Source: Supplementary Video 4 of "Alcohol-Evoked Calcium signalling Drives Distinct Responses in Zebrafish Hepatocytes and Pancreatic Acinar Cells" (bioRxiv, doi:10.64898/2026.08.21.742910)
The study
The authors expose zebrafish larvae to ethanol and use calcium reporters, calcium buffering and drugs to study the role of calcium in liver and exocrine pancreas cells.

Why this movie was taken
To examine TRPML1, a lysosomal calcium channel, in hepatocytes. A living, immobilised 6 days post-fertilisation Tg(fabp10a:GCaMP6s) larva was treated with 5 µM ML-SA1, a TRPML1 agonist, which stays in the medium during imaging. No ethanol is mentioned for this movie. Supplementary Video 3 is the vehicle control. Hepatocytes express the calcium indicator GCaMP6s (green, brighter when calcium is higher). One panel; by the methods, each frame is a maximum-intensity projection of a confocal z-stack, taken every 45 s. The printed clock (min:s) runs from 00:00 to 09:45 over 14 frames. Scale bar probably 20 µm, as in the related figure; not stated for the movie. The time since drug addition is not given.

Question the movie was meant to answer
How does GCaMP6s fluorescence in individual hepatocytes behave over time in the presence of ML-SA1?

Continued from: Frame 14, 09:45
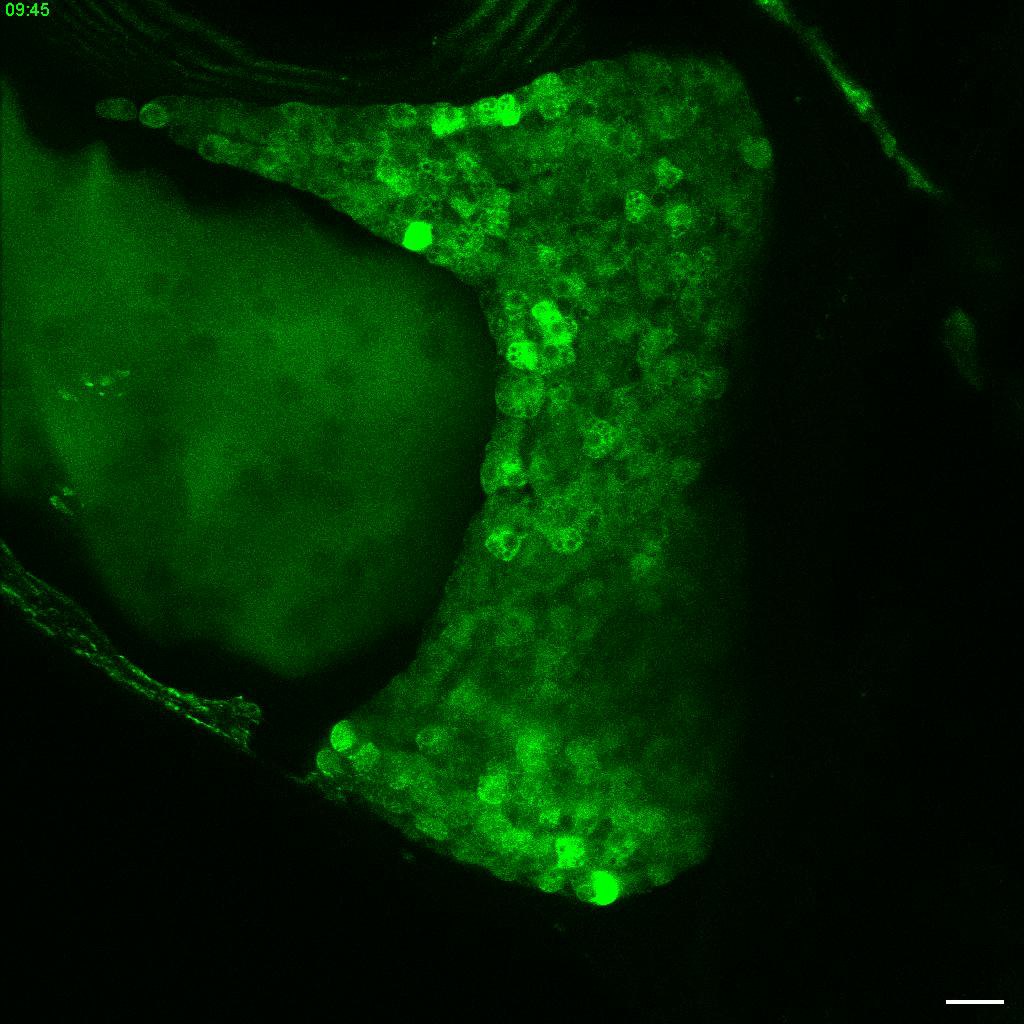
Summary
Hepatocytes hold cytosolic calcium low by pumping it into the ER and out of the cell, and raise it through release from stores and entry. GCaMP6s reports the balance. At 00:00, with ML-SA1 already present, a scattered minority of cells were bright. By 01:30, individual cells were rising and falling independently, so part of that mosaic was live signalling.

Some elevations were brief, and some repeated: one cell in the middle of the liver peaked at 03:45, 05:15 and 06:45, 90 s apart. Others lasted minutes: a yolk-facing cell jumped by 02:15, dipped partly around 06:45 and was near saturation again at 09:45, while an oval lower-lobe cell stayed bright from the start and recovered only by 08:15. Neighbours could be bright together yet changed at different rates. No liver-wide wave was resolved at 45 s sampling. Clearance probably involves ER and plasma-membrane pumps, but neither these nor lysosomal release was measured. In kidney duct cells, a higher ML-SA1 dose (100 µM) also gave both persistent rises and oscillations, the latter sustained by ER release through IP3 receptors (PMC9861594).

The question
In the presence of ML-SA1, GCaMP6s fluorescence in individual hepatocytes fluctuates asynchronously. Some cells pulse within about 90 s, some repeat, some climb or fade over minutes, some stay bright, and many stay dim. The movie answers this descriptive question clearly for this larva: 02:15 shows the abrupt sustained rise, 03:45 to 06:45 the repeated pulses, 06:45 to 09:00 one cell rising and recovering beside a slowly fading neighbour, and 09:45 new activity.

The vehicle larva (Supplementary Video 3) is nearly static. Counting frame-to-frame changes above 25% of local signal, with the same minimum size, gave 37 rises and 40 falls here against no rises and one fall there; a looser minimum gave 45 rises against four. The average liver signal drifts down about equally in both, by 16 to 17%, so bleaching does not explain the difference. The vehicle liver is dimmer, however, and this compares one larva with another. The authors report more oscillation with ML-SA1 across larvae (p = 0.008). The link to the agonist is therefore supported, but this movie has no pre-drug period or TRPML1 block, and 45 s sampling and projection can miss, merge or overlap events.

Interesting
1. Round indicator-free spaces become more evident, especially at the yolk-facing waist by 07:30 and 09:45. They could be lipid droplets or endolysosomes. Vehicle-treated hepatocytes have similar spaces, so their presence is not specific to the drug. Confidence that they are real is high; that they grow is low, since dimming and focus shifts also expose them. Lipid and lysosome dyes with a calcium-independent cytosolic marker, in drug and vehicle, would test this.

2. The long-lasting yolk-facing cell stays elevated for over seven minutes but dips partly and recovers. That favours renewed release or entry over a fixed failure of clearance, although a local focus shift or early injury remains possible. Confidence in prolonged elevation is high; in a true calcium dip, moderate. Faster imaging with a ratiometric reporter and a death marker, followed for hours, would separate these.

3. The stretch between waist and lower lobe stays mostly dim, with few flares. This could reflect regional differences in signalling or innervation, but depth and light scattering could explain it. Confidence is low. Imaging from another angle with a constant hepatocyte reporter, and mapping event rates, would test it.

